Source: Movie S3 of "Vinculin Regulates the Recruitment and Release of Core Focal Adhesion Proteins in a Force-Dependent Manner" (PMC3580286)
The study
The authors express normal and mutant forms of vinculin, a protein of cell-matrix adhesions (focal adhesions) that can bind talin and actin, in cultured cells, and use drugs that lower actomyosin tension to test how tension and vinculin activity relate to focal adhesions.

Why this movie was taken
It compares two vinculin forms in the same living U2-OS human osteosarcoma cell: full-length vinculin (vinFL-mCherry, red) and vinT12, a constitutively active full-length mutant (vinT12-GFP, green). The cell is treated with 100 µM Y-27632, a Rho-kinase (ROCK) inhibitor. Left: merged image with a yellow line. Top right: each channel in grey (vinT12, vinFL). Bottom right: normalised intensity of both channels along the yellow line (green vinT12, red vinFL). The printed clock runs from -10 to 34 min, about 1 min per frame; the label "+ Y-27632" marks treatment, presumably from 0 min. No scale bar is visible.

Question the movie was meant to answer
Does the distribution of each vinculin form change after ROCK inhibition, and if so, where and when?

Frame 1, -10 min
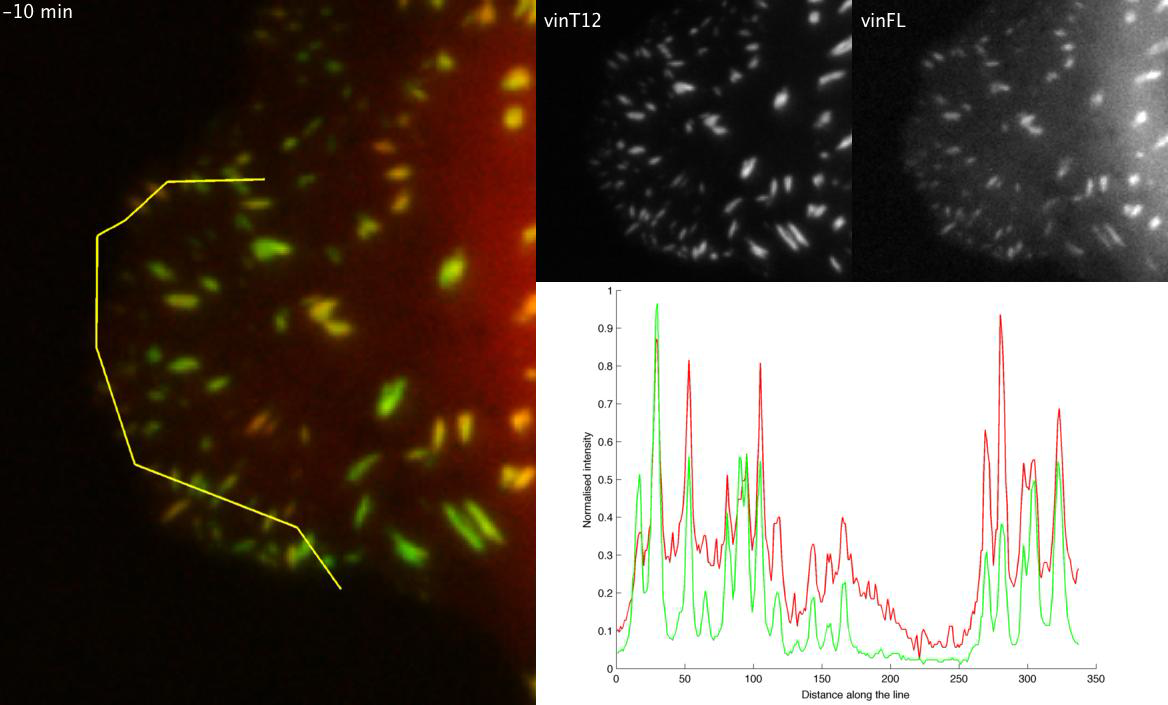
This is the spread edge of a U2-OS cell, attached to its substrate through focal adhesions: integrins bind matrix outside, talin links them to actin inside, and vinculin reinforces that link by binding both talin and actin. From other work, vinculin's head and tail bind each other in an autoinhibited form. Myosin II tension, sustained by ROCK, stretches talin, exposing vinculin-binding sites and helping keep vinculin open and in place. The T12 mutations weaken the head-tail contact, so vinT12 should need less help to stay active. Blocking ROCK asks which form still depends on tension.

Before the drug, the adhesion system is well developed, with small adhesions crowding the periphery and larger, elongated ones further in, as expected when actomyosin is pulling. Both vinculins occupy largely the same adhesions, and their peaks along the edge mostly coincide. VinFL also has a substantial diffuse pool, strongest toward the thicker cell body, whereas vinT12 is nearly confined to adhesions, with low signal between its peaks. This fits a closed, cytosolic reserve of vinFL and tighter adhesion binding of vinT12. The ratio varies between adhesions, perhaps reflecting age or local tension, but the profiles are normalised, so their heights do not give relative amounts of protein.

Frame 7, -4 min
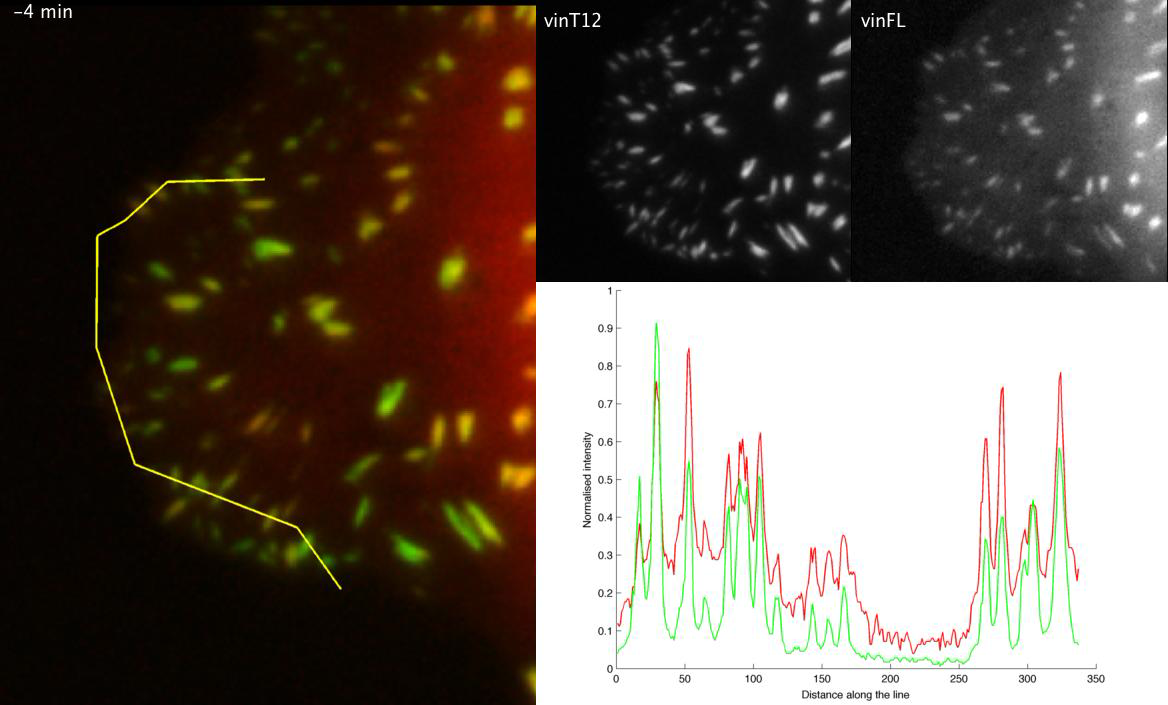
The larger adhesions hold steady before the drug: they keep their place, shape and vinT12, so actomyosin pull and the grip on the matrix are probably in balance there. The faintest peripheral adhesions are less stable. Over these six minutes they lose roughly a fifth of both vinculins, which suggests that some are already turning over. Two small edge adhesions lose vinFL steadily rather than flickering, while a few others gain it. The cell edge mostly holds, with only a slight inward shift along one stretch.

Stable does not mean static. Vinculin in adhesions exchanges with the cytosol, and in earlier work vinT12 stays in adhesions about three times longer than wild type (PMC5807537). Here binding and release of vinFL probably nearly balance, with its diffuse pool as the reserve.

Even the brightest adhesions lose a few per cent of their vinFL, about 1% per minute, while their vinT12 does not change and diffuse vinFL barely falls. A real drug response must be clearly faster than this slow baseline loss and must reach the large adhesions too.

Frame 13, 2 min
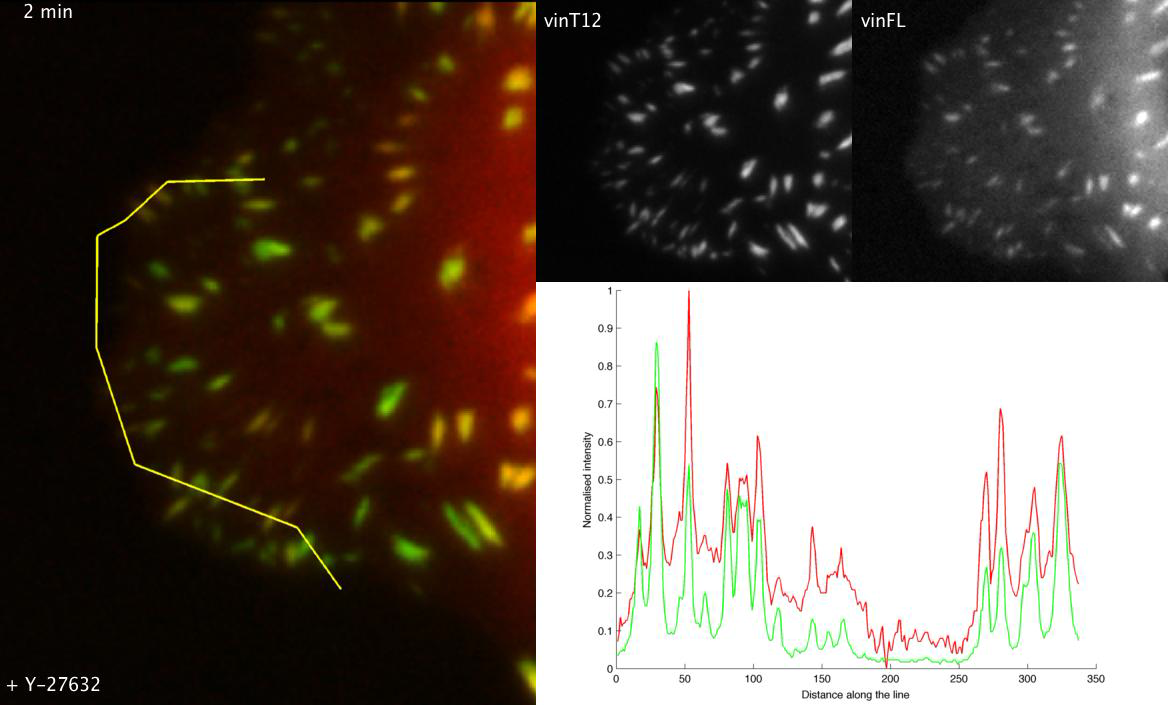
The ROCK inhibitor has been on for about two minutes, and the adhesion system has not clearly responded. The larger adhesions keep their positions, shapes and vinT12, the cell edge holds, and both vinculins still peak together along it.

A short lag is expected. Y-27632 must enter the cell and block ROCK, and myosin light chains must lose phosphate before stress fibres relax. In other cells actin at adhesions is disordered within 3 min of this drug, before adhesion proteins visibly leave (PMC3767655). Intact adhesions therefore do not show that tension is still normal, since force is not measured here.

The slow losses seen before treatment continue at much the same pace: the brightest adhesions have about a tenth less vinFL than at -4 min but nearly the same vinT12, and the faintest have lost about a fifth of both. Because bright and faint adhesions lose vinT12 unequally, bleaching alone does not explain it; small adhesions are probably still turning over. One vinFL peak jumps at 2 min, without its neighbours or vinT12, so it is probably noise. No loss here can yet be credited to the drug.

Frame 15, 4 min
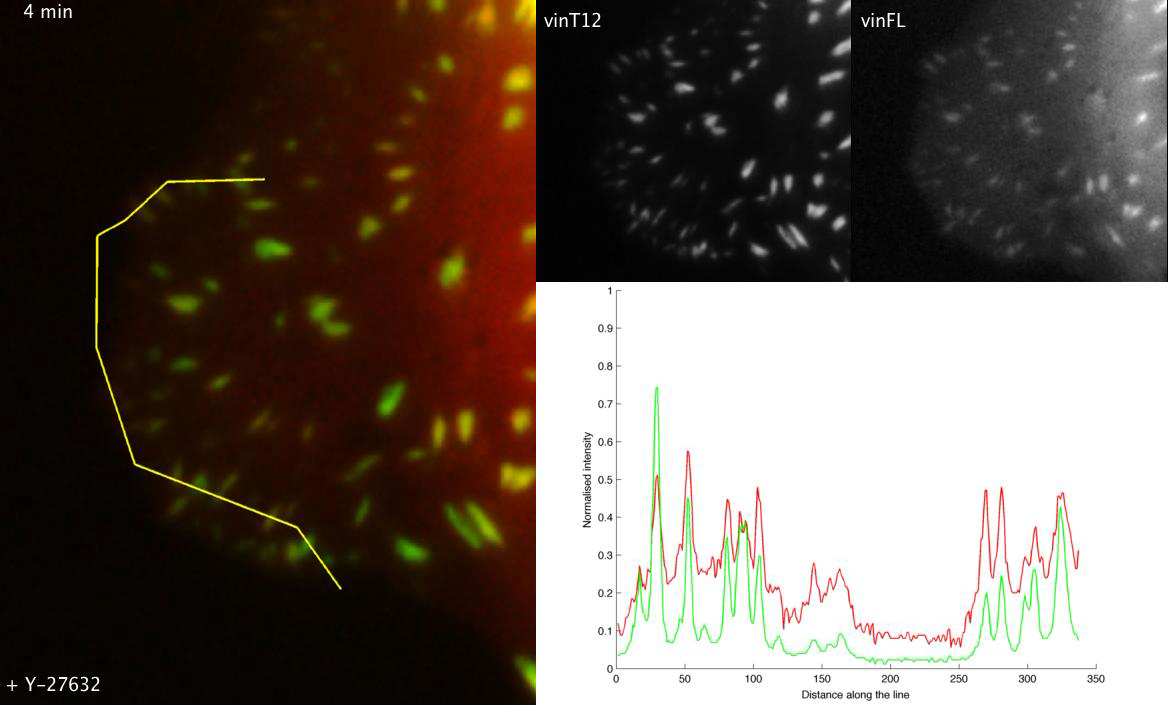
The adhesions start to respond: vinFL leaves them abruptly, beginning at 3 min. Across the cell the larger adhesions lose about a third of their vinFL contrast in two minutes, some ten times faster than before the drug, and nearly all vinFL peaks along the edge drop together. The diffuse signal falls much less, so vinFL stands out less from the cytosol. Adhesions near the cell body lose vinFL too, so the change is not confined to the edge. Falling myosin pull would probably let talin refold and vinFL close, so release outpaces rebinding.

VinT12 now separates by adhesion size. The largest adhesions lose only about a tenth of it and stay in place, so their vinFL loss precedes any disassembly. The small peripheral adhesions lose a third to almost half of their vinT12, and several at the outermost margin nearly vanish. This view is slightly blurred, which could exaggerate the dip, but blur alone cannot easily explain so unequal a loss among neighbours. Weakly built adhesions may be starting to come apart.

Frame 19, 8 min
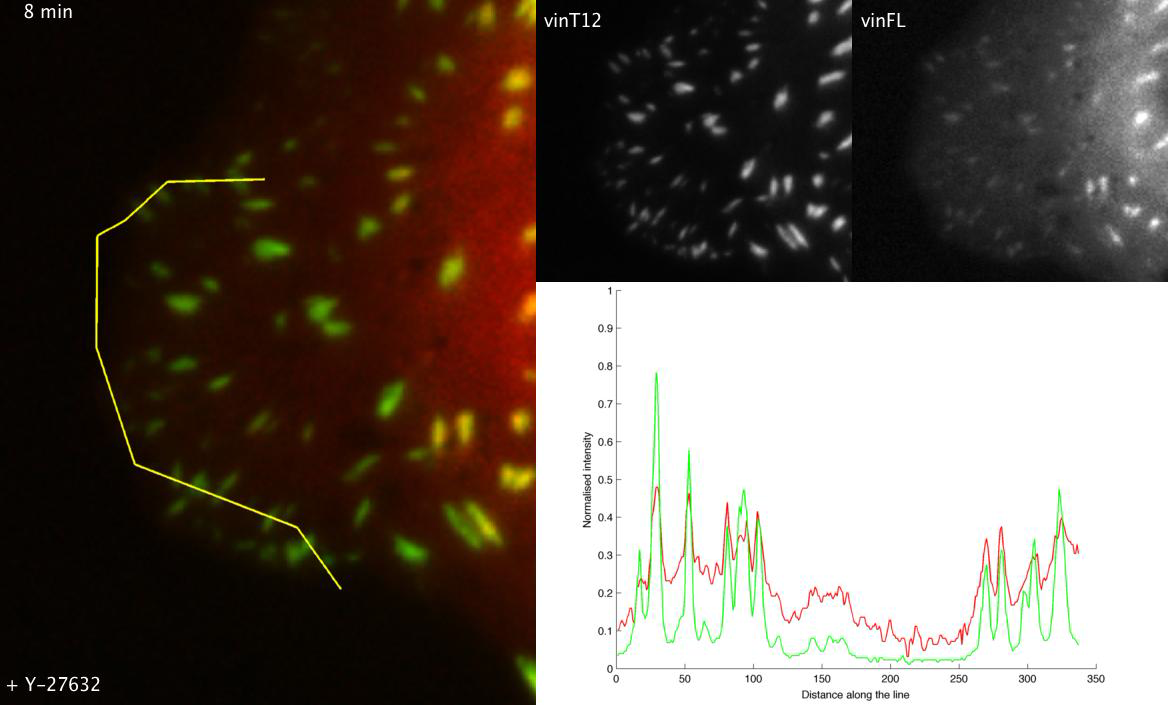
The larger adhesions are now clearly parting with vinFL while holding vinT12. Along the edge, most vinFL peaks sink gradually between 4 and 8 min, some by about a fifth to a quarter, and the weakest almost merge into the diffuse signal. That signal hardly falls, which argues against mCherry bleaching and fits vinFL returning to the cytosol. The response is uneven: after the sharp early drop, large adhesions near the cell body hold about two thirds of their vinFL and change little here, perhaps because they retain more tension.

VinT12 recovers partly at medium-sized adhesions, so some of the earlier dip was probably blur. The faintest peripheral adhesions do not recover: they stay at less than half of their vinT12 before the drug, so their loss is real and the mutant does not protect them. The larger adhesions keep their positions and shapes. Their scaffold therefore outlasts much of its vinFL, probably because lower tension leaves fewer exposed talin sites and favours vinFL closure, whereas open vinT12 can bind talin without force in other cells (PMC7039207). Tension and conformation themselves are not measured here.

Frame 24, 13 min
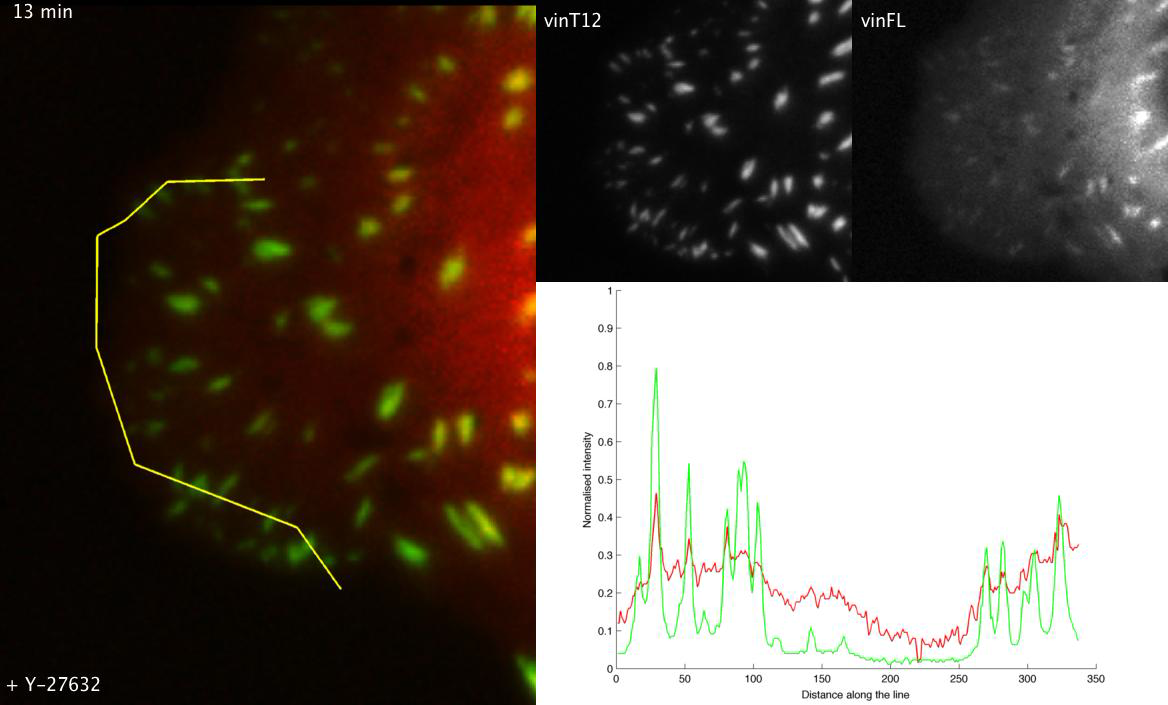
The adhesions keep losing vinFL while their vinT12 content holds, so the two forms are now largely uncoupled along the edge. VinFL drains gradually: several peaks fall by about a sixth to a third between 8 and 13 min, and the closely spaced adhesions near the start of the line blur almost into one diffuse plateau. The signal between adhesions holds or rises slightly, which supports a return of vinFL to the cytosol rather than bleaching. The loss remains uneven: the adhesion with the strongest vinT12 peak barely changes in vinFL, and adhesions near the cell body stay visibly vinFL-positive.

VinT12 only fluctuates, with some peaks ending higher, and neither the adhesions nor the cell edge shift. The talin-integrin scaffold is therefore probably still there to bind vinculin. VinT12 may itself be preserving it, since in many cells without this mutant ROCK inhibition dissolves adhesions within tens of minutes. It could also compete with vinFL for the remaining talin sites, adding to the effect of lost tension.

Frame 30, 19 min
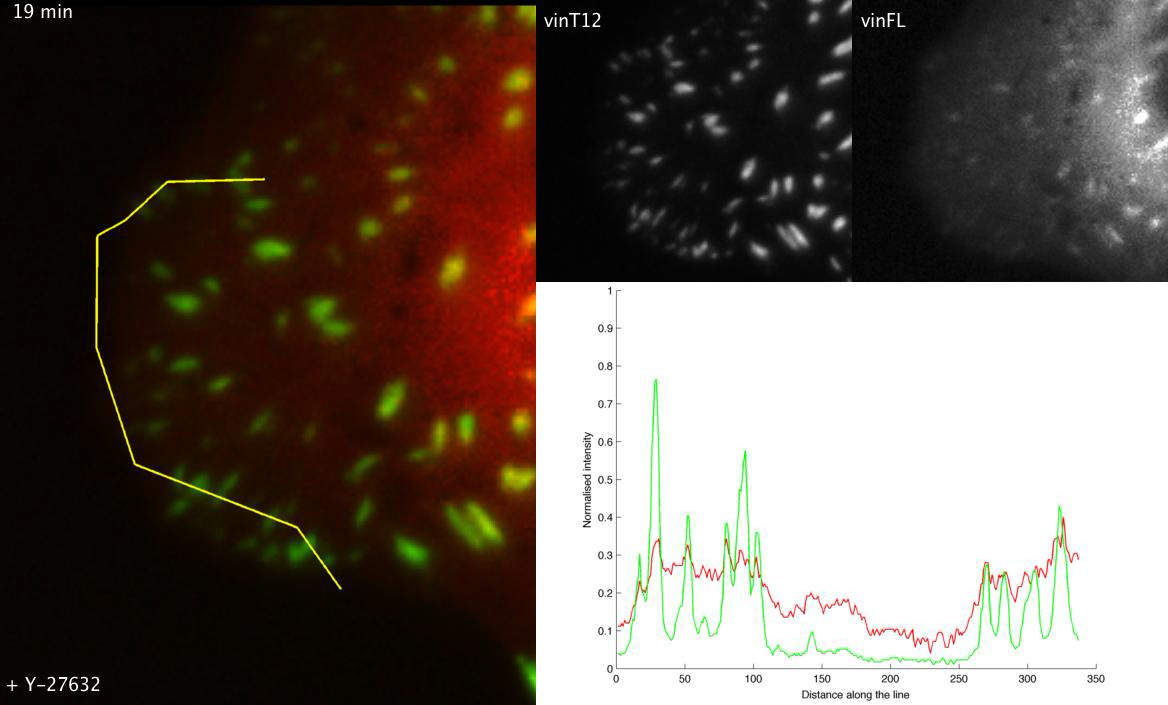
The strongest edge adhesion gives up more of its vinFL, after a pause between about 7 and 13 min that followed its sharp early drop. Its peak falls from about 0.46 to 0.38 by 15 min, then drifts to 0.34, roughly halving its excess over the nearby diffuse signal. Most other edge adhesions have little left to lose and change little, as if approaching a new, lower balance between binding and release. Adhesions near the cell body, which also lost vinFL early but kept more of it, drop from about 0.55 to 0.4-0.5 of their level before the drug. They respond at the same time as the edge but less completely, perhaps because of greater residual tension. Bright vinFL granules have been building up in the thick region there; they are not adhesions and make this contrast harder to read.

VinT12 stays concentrated in the larger adhesions. The strongest peak holds near 0.8, medium-sized adhesions lose about a tenth, and the faintest stay near half of their starting level. The larger adhesions and the cell edge show little movement, suggesting that vinT12's open form can stay bound after tension probably falls too low to retain most vinFL.

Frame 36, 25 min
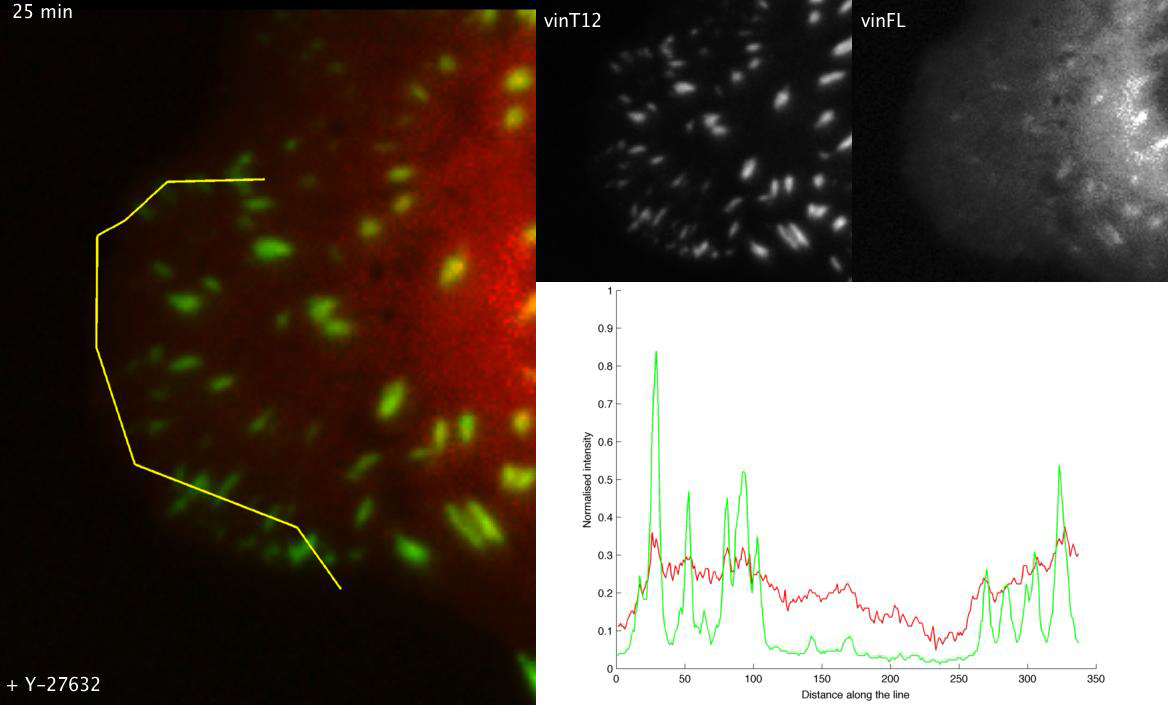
The adhesions have probably settled into a new, low-tension balance for vinFL. The strongest edge adhesion only fluctuates around 0.34 to 0.38, so its loss has largely stopped, and little vinFL stands out above the diffuse pool elsewhere along the edge. Adhesions near the cell body still hold about half of their vinFL, so the exchange has slowed before every adhesion is emptied, perhaps because residual tension or talin binding still retains some.

VinT12 stays in the same larger adhesions without general loss or gain. The last edge adhesion looks about a quarter stronger, but only compared with a low value at 19 min, so this is fluctuation rather than clear strengthening.

The cell now begins to spread. Diffuse vinFL rises along the outermost margin, from about 0.10 to 0.14 in one stretch, without a matching adhesion peak, and the margin moves outward from about 23 min, filling the hollows between its former anchoring points. The adhesions do not move outward with it. Lower contractility would favour this, because a relaxed edge is no longer pulled inward between adhesions, though local thickening could add to the signal.

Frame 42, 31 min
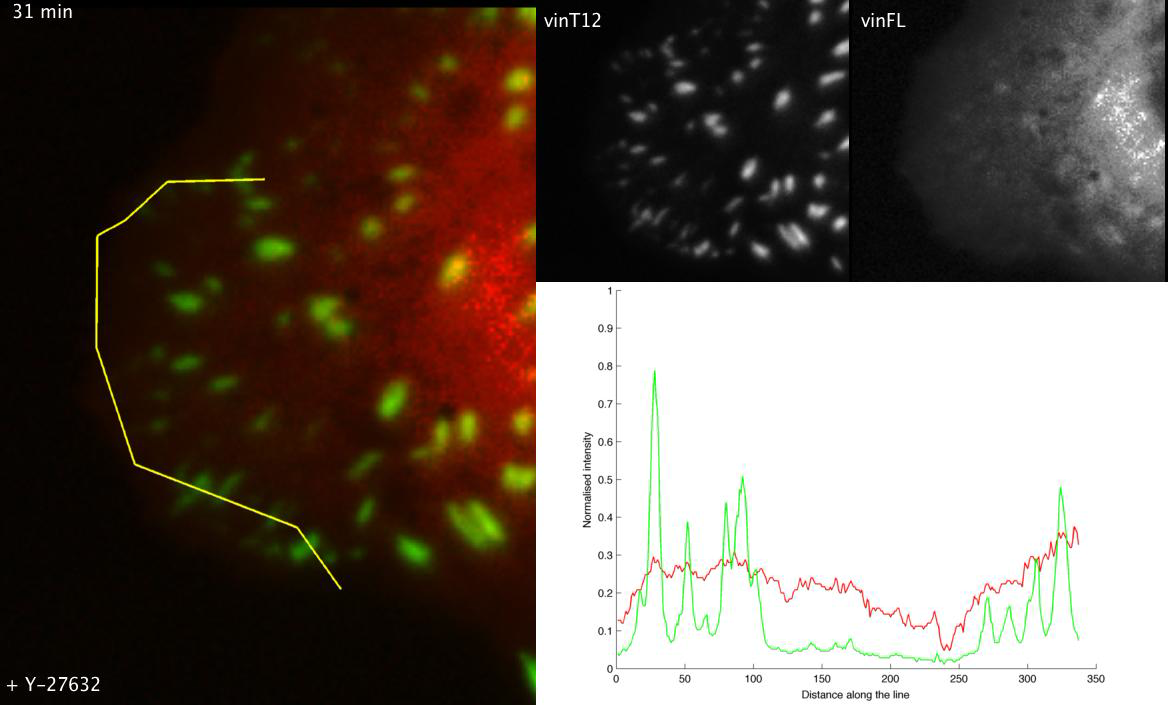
The edge adhesions remain in the low-tension state, with vinFL now spread almost evenly through the cytosol and vinT12 still bound in the larger ones. At the strongest edge adhesion vinFL moves between about 0.29 and 0.36 without a steady trend, and its peak nearly merges into the surrounding plateau. Binding and release therefore probably remain close to balance there.

VinT12 again divides by size. The largest adhesions hold a little under nine tenths of their starting level without a trend, which argues against bleaching. Smaller ones slip by roughly a sixth to a fifth by 30 min, so weak adhesions may still be shrinking; their further dip at 31 min coincides with a slight loss of focus and is less certain.

Adhesions nearer the cell body still contain some vinFL, though bright granules there, perhaps vesicles, obscure its contrast. Small dark spots in the diffuse vinFL are probably organelles excluding cytosol. The margin stays beyond its outline at treatment and now runs as a smooth convex curve instead of being scalloped between adhesions, which fits reduced contractility.

